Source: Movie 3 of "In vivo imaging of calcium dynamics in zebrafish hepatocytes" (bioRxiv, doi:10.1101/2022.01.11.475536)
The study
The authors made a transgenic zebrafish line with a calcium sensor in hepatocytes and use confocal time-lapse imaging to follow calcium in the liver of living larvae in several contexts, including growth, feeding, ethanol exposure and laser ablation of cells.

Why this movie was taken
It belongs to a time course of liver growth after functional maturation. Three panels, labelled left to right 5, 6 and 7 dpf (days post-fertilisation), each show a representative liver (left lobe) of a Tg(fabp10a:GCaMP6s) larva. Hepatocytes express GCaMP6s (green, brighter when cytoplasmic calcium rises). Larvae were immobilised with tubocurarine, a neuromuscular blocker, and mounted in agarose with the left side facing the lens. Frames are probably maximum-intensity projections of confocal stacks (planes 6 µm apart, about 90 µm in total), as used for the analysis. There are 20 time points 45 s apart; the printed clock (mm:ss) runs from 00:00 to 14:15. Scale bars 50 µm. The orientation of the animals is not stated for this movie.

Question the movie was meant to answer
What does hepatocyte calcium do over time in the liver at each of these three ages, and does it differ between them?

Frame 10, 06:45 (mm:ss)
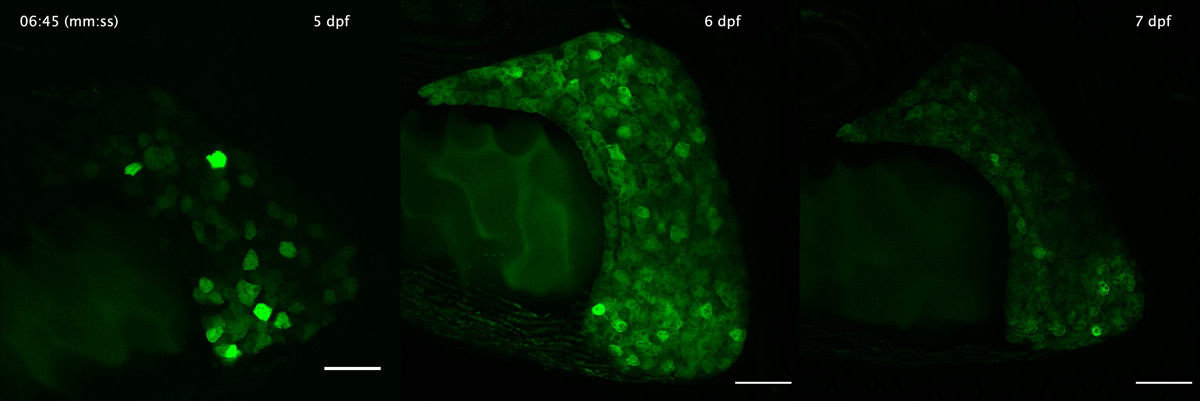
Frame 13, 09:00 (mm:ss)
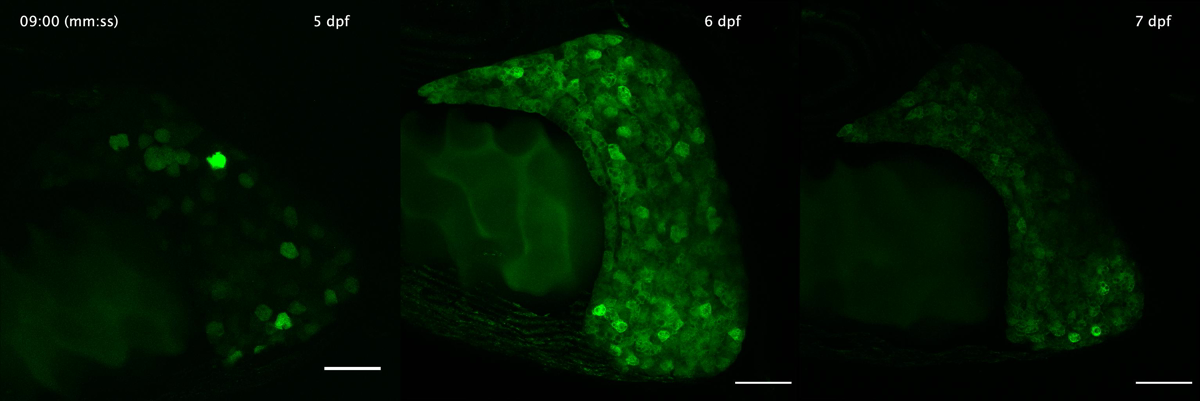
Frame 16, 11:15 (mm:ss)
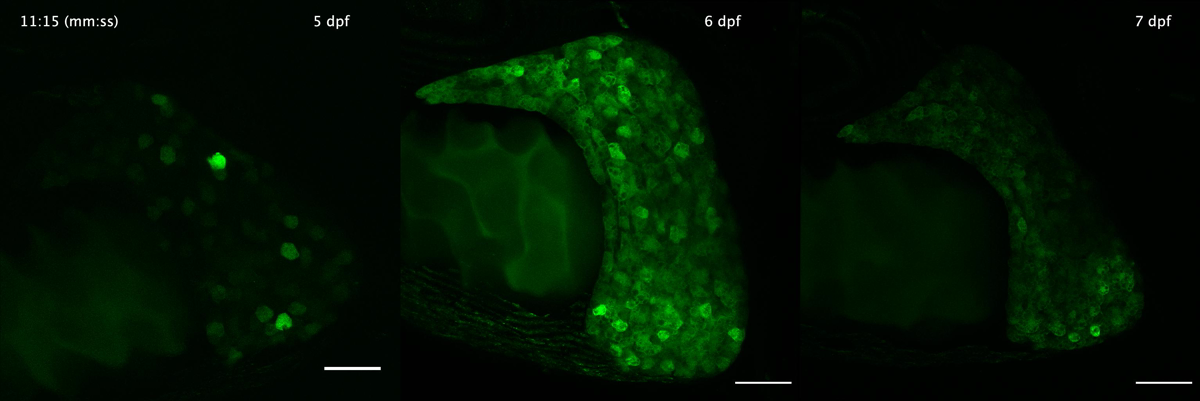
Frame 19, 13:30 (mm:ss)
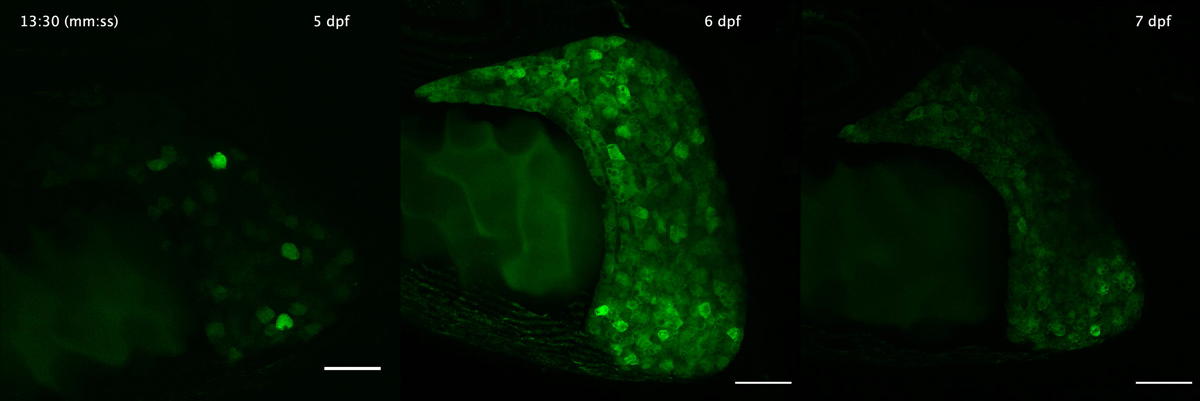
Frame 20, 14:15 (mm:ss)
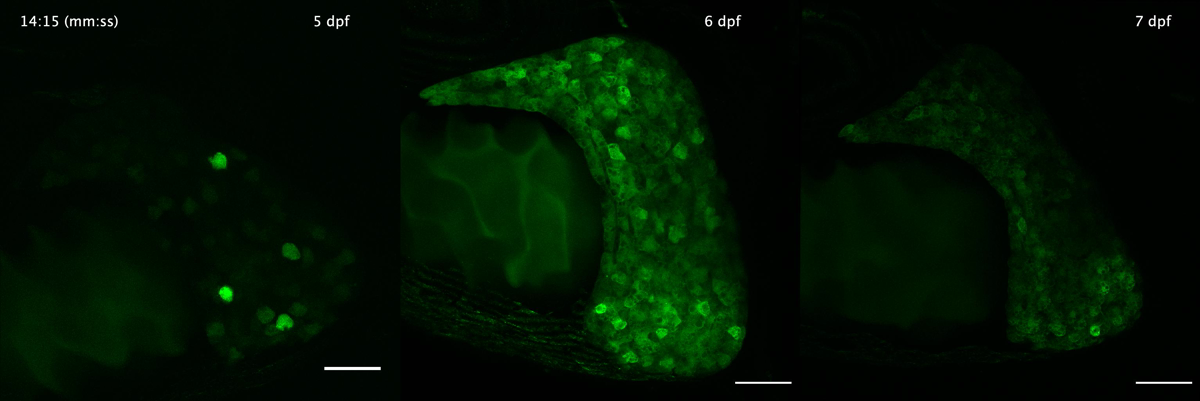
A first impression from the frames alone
Rim and inner hepatocytes alternate repeatedly, with the inner cells one frame after the rim. Frames show rim peaks at 08:15, 10:30 and 12:00, and inner-cell peaks at 09:00, 11:15 and 12:45. A faint patch just beneath the bright outer-margin cell seems to appear with the inner group at 11:15 and 12:45. A coupled oscillator with inward spread could do this. Because the intervals are only two or three frames, the true period may be aliased, and a tissue rocking between two positions (for example from gut motility) would also give strict alternation. Dim neighbours that stay put argue against rocking but do not exclude a local tilt.

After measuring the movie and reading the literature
Some liver calcium pulses start at the edge
In one living 5-day-old zebrafish liver, three small calcium pulses in a row lit cells at the organ's outer edge one video frame (45 seconds) or so before cells 30 to 55 µm further in, and an edge-first order also appears in three other larvae, but the imaging is too slow to show the true delay or how the signal travels.

The tests that would settle this, fast single-plane imaging, a red reference and gap-junction block, cannot be run on these files. What can be settled is the order of events.

Late in Movie 3 the 5 dpf liver has almost gone dark, leaving small calcium pulses near its narrow end. The first reader saw rim and inner hepatocytes taking turns, and the pixels agree. Rim cells peak in frames 11-12, 15 and 17, inner cells in 13, 16 and 18; the inner trace matches the rim trace one frame late (r = 0.87, against 0.06 unshifted), wherever the groups are divided. The patch under the bright margin cell lights with the inner group. Over the whole upper lobe, all three bursts are edge-first. The first is clear under a spatially smooth null (p <= 0.004), while the second and third are marginal (p 0.02-0.13). Only three to five of ten inner cells join the later bursts, and four or five were still or already on when the first began.

Rocking is not the cause: shifts are about half a pixel at most, without alternation. Nor is an oscillator shown, since there are three bursts at irregular spacing.

The order recurs. Movie 2, another 5 dpf liver, is edge-first in three of three rounds at both ends; Movie 1's tubocurarine liver and Movie 4's fed liver are edge-first in one of two rounds each. Each such test alone is weak (p 0.02-0.17), rounds in a fish are not independent, and in Movie 1 a sideways sweep fits nearly as well. Ethanol and tricaine livers have no steady order.

The serious rival is the microscope. A stack probably takes about 34 s of each 45 s (inferred), so a simultaneous pulse could appear one frame earlier in cells lying in later planes. That could explain the second and third bursts. It does not explain the first, where nine of ten rim cells were on in two successive frames while four of ten inner cells stayed dark in both and lit in the next. Even there, the true delay may be as short as about 11 s.

The source paper reports synchronized waves, and its Figure 1A contains a margin-first snapshot, but it states no direction or lag. Known mammalian lobular waves run pericentral to periportal. Edge-to-centre order in the zebrafish liver was not found in print. Whether cells pass the signal inward, or marginal cells simply receive or respond to something sooner, is untested.

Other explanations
(1) Plane-timing artefact as sole cause (about 18%): projections mix planes taken at different moments. Ablation stacks took 8.6 s for 4 planes, so ~16 planes would need ~34 s of the 45 s (inference). A synchronous pulse could then look rim-first by one frame if rim cells lie in later planes. This can explain bursts 2 and 3, and most one-frame differences in other movies. It cannot explain the 4 of 10 inner cells of burst 1, unless the rim pulsed twice; with worst-case plane order their true minimum delay is about 11 s, so 45 s is not a measured delay. (2) Tissue rocking or tilt (3%): in-plane shifts in f10-20 are <=0.35 px for liver regions and a slow <=0.55 px drift for gut, with no alternation; single cells change up to about eightfold beside constant ones. A pure z tilt was not measurable. (3) Independent or patchy spiking ordered by chance (14%): bursts 2-3 and single events elsewhere are only marginal under smooth nulls, but the sign is edge-first in all 8 of those tests. (4) Circulating agonist or a sensitivity gradient reaching marginal cells first, rather than cell-to-cell spread: a mechanism within the best reading, not separable. (5) Self-sustained coupled oscillator: unsupported; three irregular bursts in one fish. (6) Display or saturation: the only saturated cell in the upper region was excluded; order rests on relative changes within cells.

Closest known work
Nearest opened: PMC6180170 (passages; the lobular-wave paper the source cites as Verma 2018). Same: hepatocyte calcium waves with ordered onset. Differs: vasopressin-perfused mouse liver, lobule scale, usually pericentral to periportal, 4 s sampling. PMC8662697 (passages): model paper quoting 15-25 µm/s; here 25-45 µm of depth with a true delay anywhere from about 11 s to over 2 min allows roughly 0.2-4 µm/s for the four late cells only, a loose bound and only if it is propagation. PMC11696257 (passages): Drosophila fat body, head-to-tail waves set by circulating hormone plus local gap-junction waves; same: spontaneous organ-scale waves in a liver-like tissue; differs: no edge-to-centre order. Left as new: edge-first order in larval zebrafish liver. Nine literature searches found none, but they cover only titles and abstracts of open papers.

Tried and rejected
Rocking: registration and cell centroids, no alternating shift. Depth vs centroid time within bursts: not significant, 3 of 3. Pooled f14-20 block test: null (rho 0.19; any-outline depth 0.12). Any-outline depth instead of outer-edge depth: burst p 0.002/0.012, 0.031/0.039, 0.057/0.09. Lower lobe in bursts 2 and 3: too few active blocks (5 and 1 of 636). Movie 1 f19-20: no order measurable; Movie 4 second round: none. Tricaine windows rho -0.14, 0.15, -0.09, -0.07 and ethanol 0.11, 0.04, -0.05, -0.19: no order, but single-cell activity there is not a matched control. Smooth-map null weakened the other-movie p-values. Withdrawn from my first draft: a 45-90 s delay, and the claim that the signal is far slower than published waves by a stated factor.

